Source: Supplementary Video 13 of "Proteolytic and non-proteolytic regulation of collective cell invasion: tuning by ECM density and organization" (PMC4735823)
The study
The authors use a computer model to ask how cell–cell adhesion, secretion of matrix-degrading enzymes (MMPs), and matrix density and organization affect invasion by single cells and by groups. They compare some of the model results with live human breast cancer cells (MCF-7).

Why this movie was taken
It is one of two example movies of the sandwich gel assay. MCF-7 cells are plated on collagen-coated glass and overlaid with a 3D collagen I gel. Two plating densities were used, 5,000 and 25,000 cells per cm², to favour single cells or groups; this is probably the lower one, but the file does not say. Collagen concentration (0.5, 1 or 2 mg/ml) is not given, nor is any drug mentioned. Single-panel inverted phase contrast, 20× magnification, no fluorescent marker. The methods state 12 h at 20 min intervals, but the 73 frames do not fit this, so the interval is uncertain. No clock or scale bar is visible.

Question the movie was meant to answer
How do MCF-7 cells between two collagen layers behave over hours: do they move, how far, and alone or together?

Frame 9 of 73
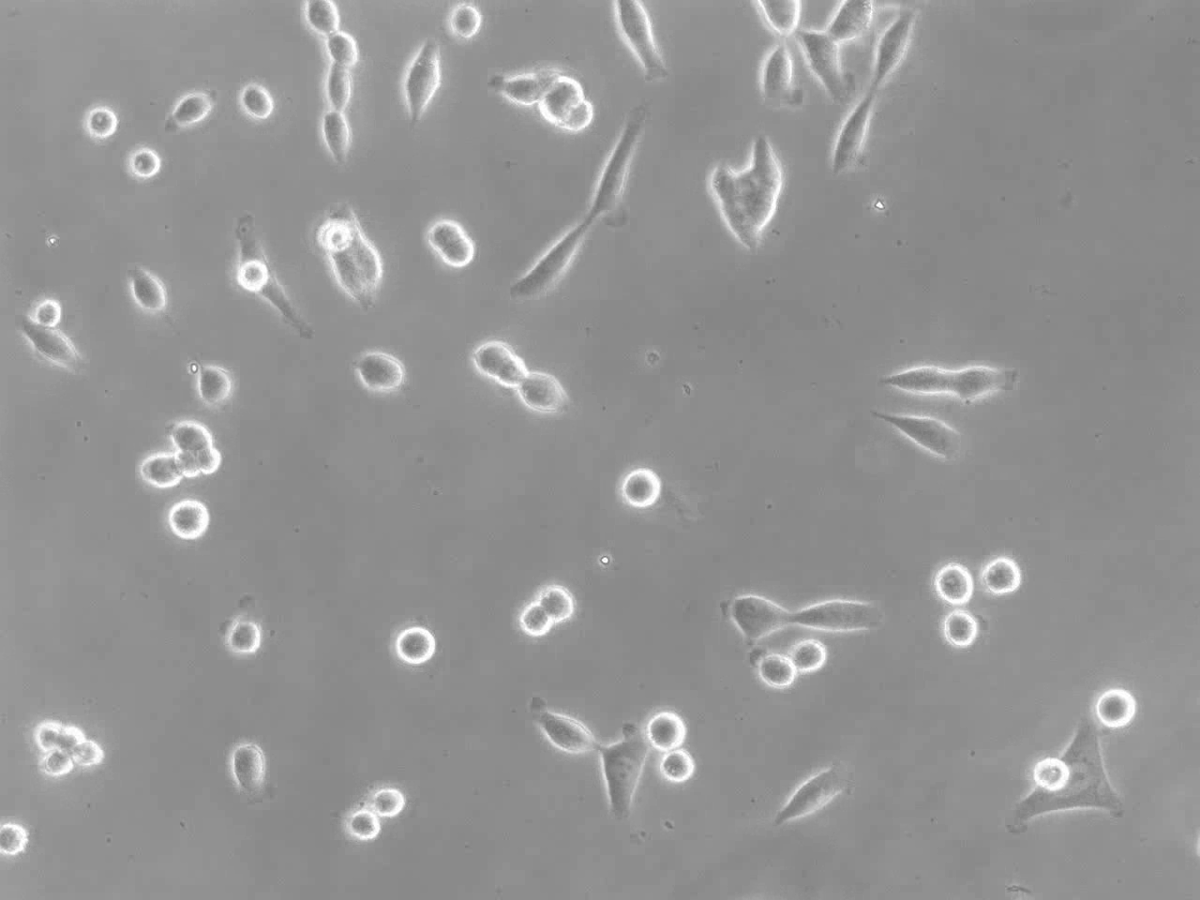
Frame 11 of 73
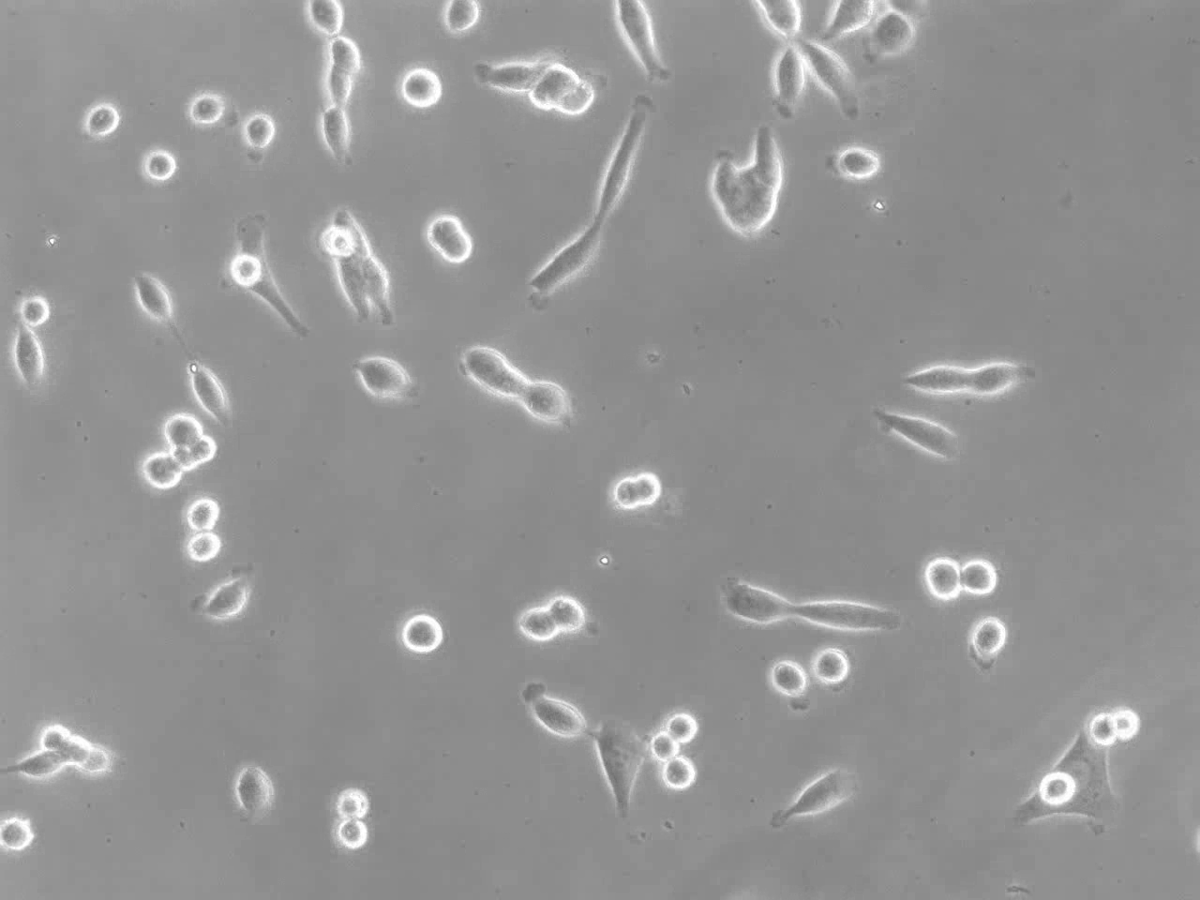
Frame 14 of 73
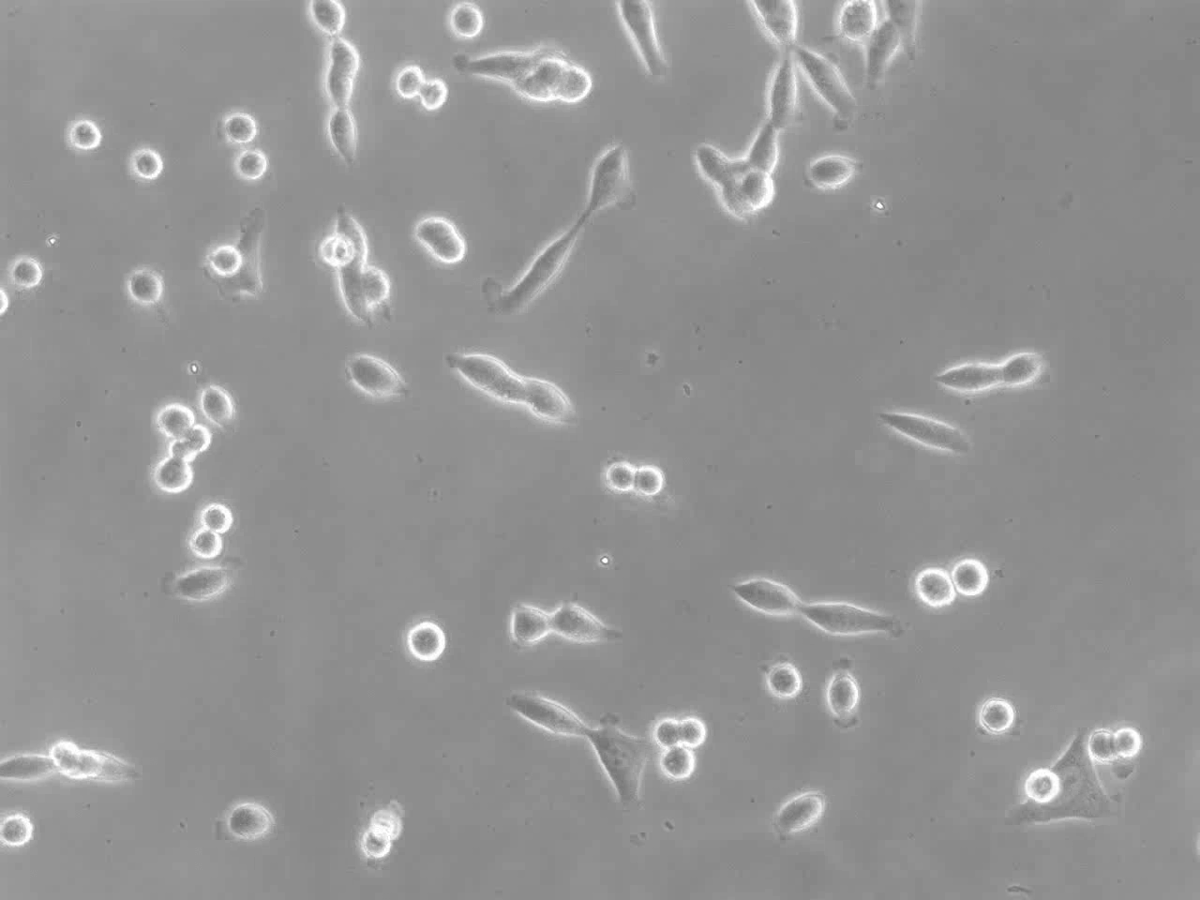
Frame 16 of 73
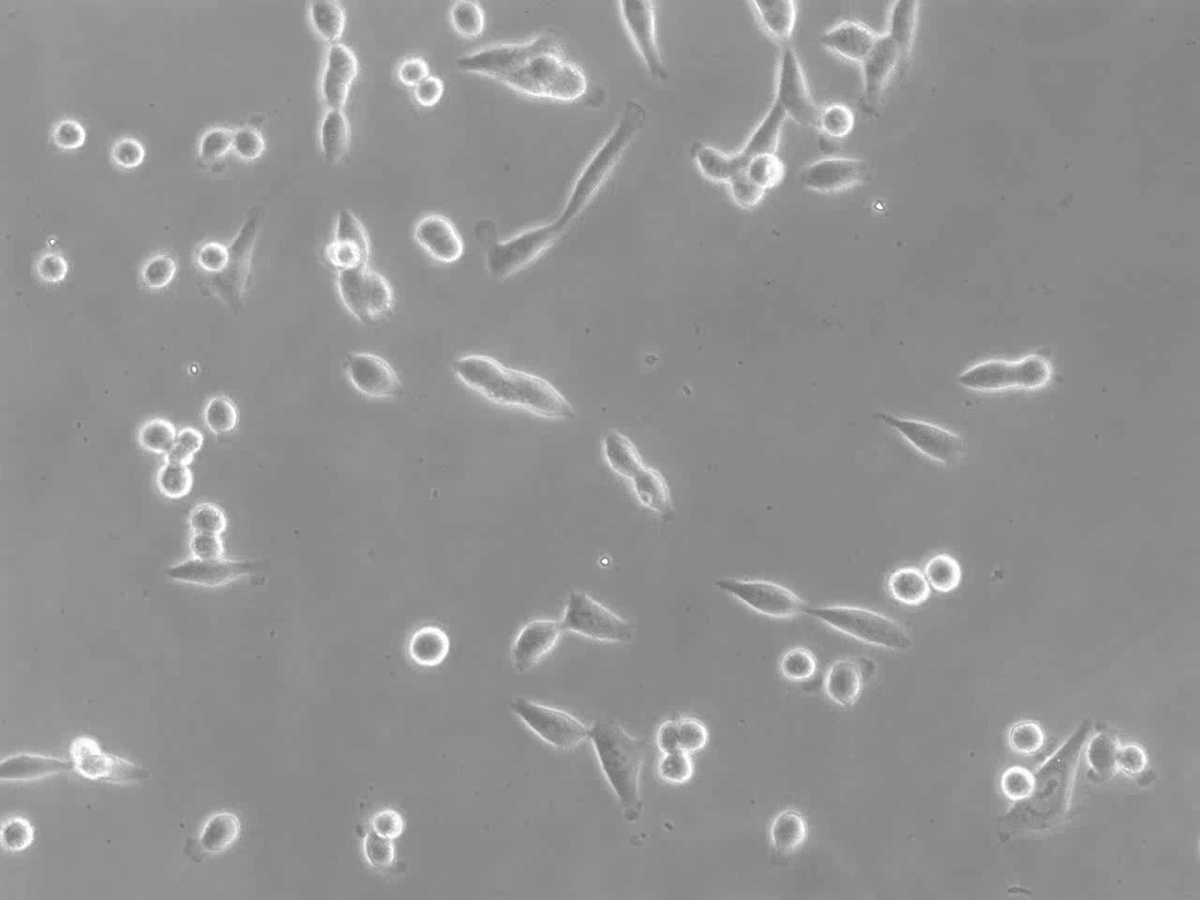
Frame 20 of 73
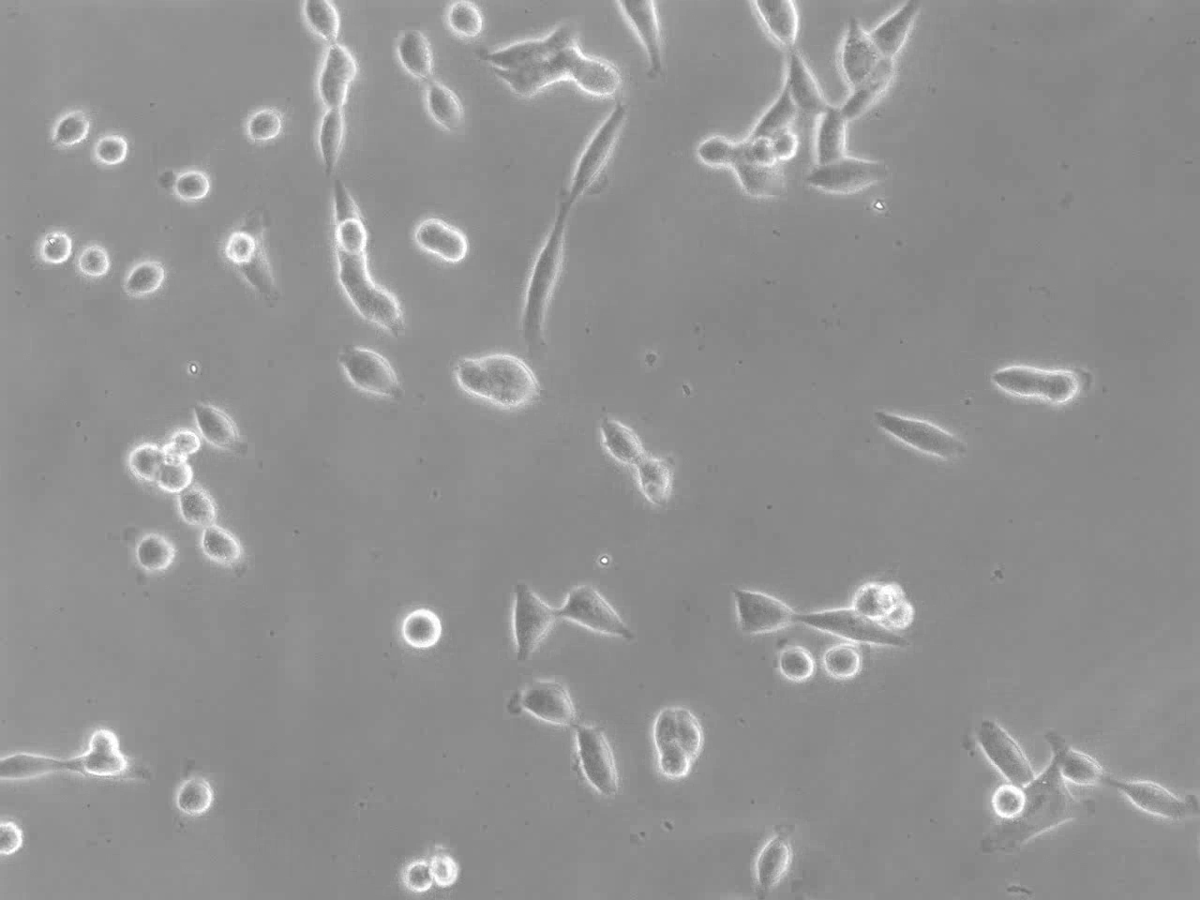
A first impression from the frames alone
A round cell riding on a spread cell seems to sink into the strand and become its branching cell. Seen: in frames 9-19 a bright round body sits on the flattened lower segment. In frames 20-23 it loses its bright halo and becomes a ring within the strand outline, just as the two segments link. By frame 25 the ring is barely visible, and by frame 27 a new side protrusion comes out at almost the same place. It later broadens into the many-cornered hub of the strand (frames 44-52). My notes recorded the side protrusion without linking it to the vanished body. Inference: the rider inserted itself vertically between its neighbours and spread, so groups may grow by cells coming down from above as well as by sideways migration. Alternatives are engulfment (entosis) followed by digestion, or a coincidental protrusion from the host cell.

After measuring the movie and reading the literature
A perched round cancer cell joins the strand
In one event, a round breast cancer cell sitting on its flattened neighbours loses its bright halo over about seven frames and opens onto the edge of the cell strand just where a side arm then grows, so it most probably spread and made that arm, although no marker shows which cell owns it.

The tests that would settle this, two-colour labelling and depth imaging, cannot be run on an unlabelled phase-contrast movie. What follows is one event, with the cell's identity inferred from continuity.

The event is real. A clump of about three MCF-7 cells sits in the upper left at the start. Two members flatten while the third stays round and bright on top of them to about frame 19. Its centre darkens and its halo fades on the sides not hidden by the strand's own halo, until at frames 22-24 it is a thin closed ring within the strand outline. In frame 25 the ring is open and continuous with a bulge of the left edge, and in frame 26 a dark lamella comes from that bulge. By frame 29 the strand there has widened from 44 to 74 pixels. Over frames 25-29 outward steps of the strand's edges occur only around this place.

Drift and contrast loss do not explain it, and a rider at lower right keeps its ring through the same interval.

The best reading is that the rider spread at its partner's edge and that the arm is largely its own. Three results weaken this. The strand's left edge shifts as a whole in the single interval that matters; a second arm leaves the other side at frame 44 with no rider seen; and the host runs through the same stretch. A host-made arm stays at about one in five. Digestion after engulfment is unlikely, since entosis in adherent MCF-7 takes many hours. This rider did not divide.

It is not a rule. Of five single riders followed, one made an arm where it vanished. One spread beside its host, one stayed round to the end, one small body was still round at frame 68, and one split in two and then flattened into its cluster.

Two parts of the interpretation go too far. The rider belonged to the clump from frame 1, so the group did not gain a cell. The hub of frames 44-52 also includes neighbouring cells. In the companion movie clumps flatten into sheets, but single riders cannot be followed.

The source paper does not report this; Figure 6 plots translocation and draws one cell layer. The nearest known result is the incorporation of phase-white breast cancer cells, and of endothelial cells themselves, into an endothelial layer. What remains is a modest new setting, a strand of like cells under collagen, seen once.

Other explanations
1. Side arm made by the host or upper cell, with the rider spreading unseen or becoming the spindle below: about 20%. FOR: the host continues through the same stretch; the left edge and upper junction move together in f25; another arm later appears at about the same level on the right (f44). AGAINST: the lamella comes from the ring's own bulge, about 45 px below the small spur at the upper junction.
2. Engulfment then escape: about 6%. FOR: 4 of 13 inner MCF-7 cells exited in PMC5624876, and the ring opens at an edge. AGAINST: the halo of f3-19 places the body on top; no complete vacuole is seen.
3. Engulfment then digestion: about 4%. FOR: a closed ring inside a cell outline in f20-24. AGAINST: open within about 7 frames (70-140 min), while adherent MCF-7 entosis stages last about 1, 7, 3, 3 and more than 24 h; no remnant seen.
4. Mitotic rounding: below 3% for A, which stays round for over 16 frames with no split. Rider F in the same movie does look mitotic, so this rival applies to some riders.
5. Focus, contrast or detachment: below 2%. Rider C stays sharp and no body is seen leaving. A separate dark disc near the neighbouring group (arrives f40-44, gone by f54) shows that a ring in a strand need not be a joined cell.

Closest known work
Nearest: PMC4183660 (opened, passages). Phase-white MDA-MB-231 cells on an endothelial monolayer 'incorporate', displacing neighbours and spreading on the matrix in 40-60 min; added endothelial cells also spread into their own monolayer. Same: bright sphere to flattened member on a similar time scale. Left as new: a strand of like cells under collagen, and a side arm at the site, in one event.
PMC4266671 (opened, passages): uveal melanoma cells enter at endothelial junctions, touch the substrate and flatten. Same sequence, other cells, with entry route shown.
PMC5624876 (opened, passages): entosis in adherent MCF-7, 9 of 13 inner cells degraded and 4 exited, over many hours. Used to test engulfment.
PMC11285874 (search listing only): aggregate spreading into a monolayer.
No paper on this event in MCF-7 sandwich gels was found (searches 25, 32, 36, 37; limited).

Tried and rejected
- Ring tracking past f24: drifts onto the strand edge.
- Mean ring brightness alone: confounded by the strand halo, so split into eight sectors, two of which show no loss.
- Global dimming or focus as the cause: rejected.
- The ring at the neighbouring group (f45-50) as a second sinking cell: rejected, a separate dark disc that comes and goes.
- Rider F as a second case like A: rejected, it splits in two first.
- The lower-left and upper clumps as rider cases: several overlapping cells, so only 'clump flattens' can be said.
- A per-rider count in Supplementary Video 14: too crowded and low in contrast.

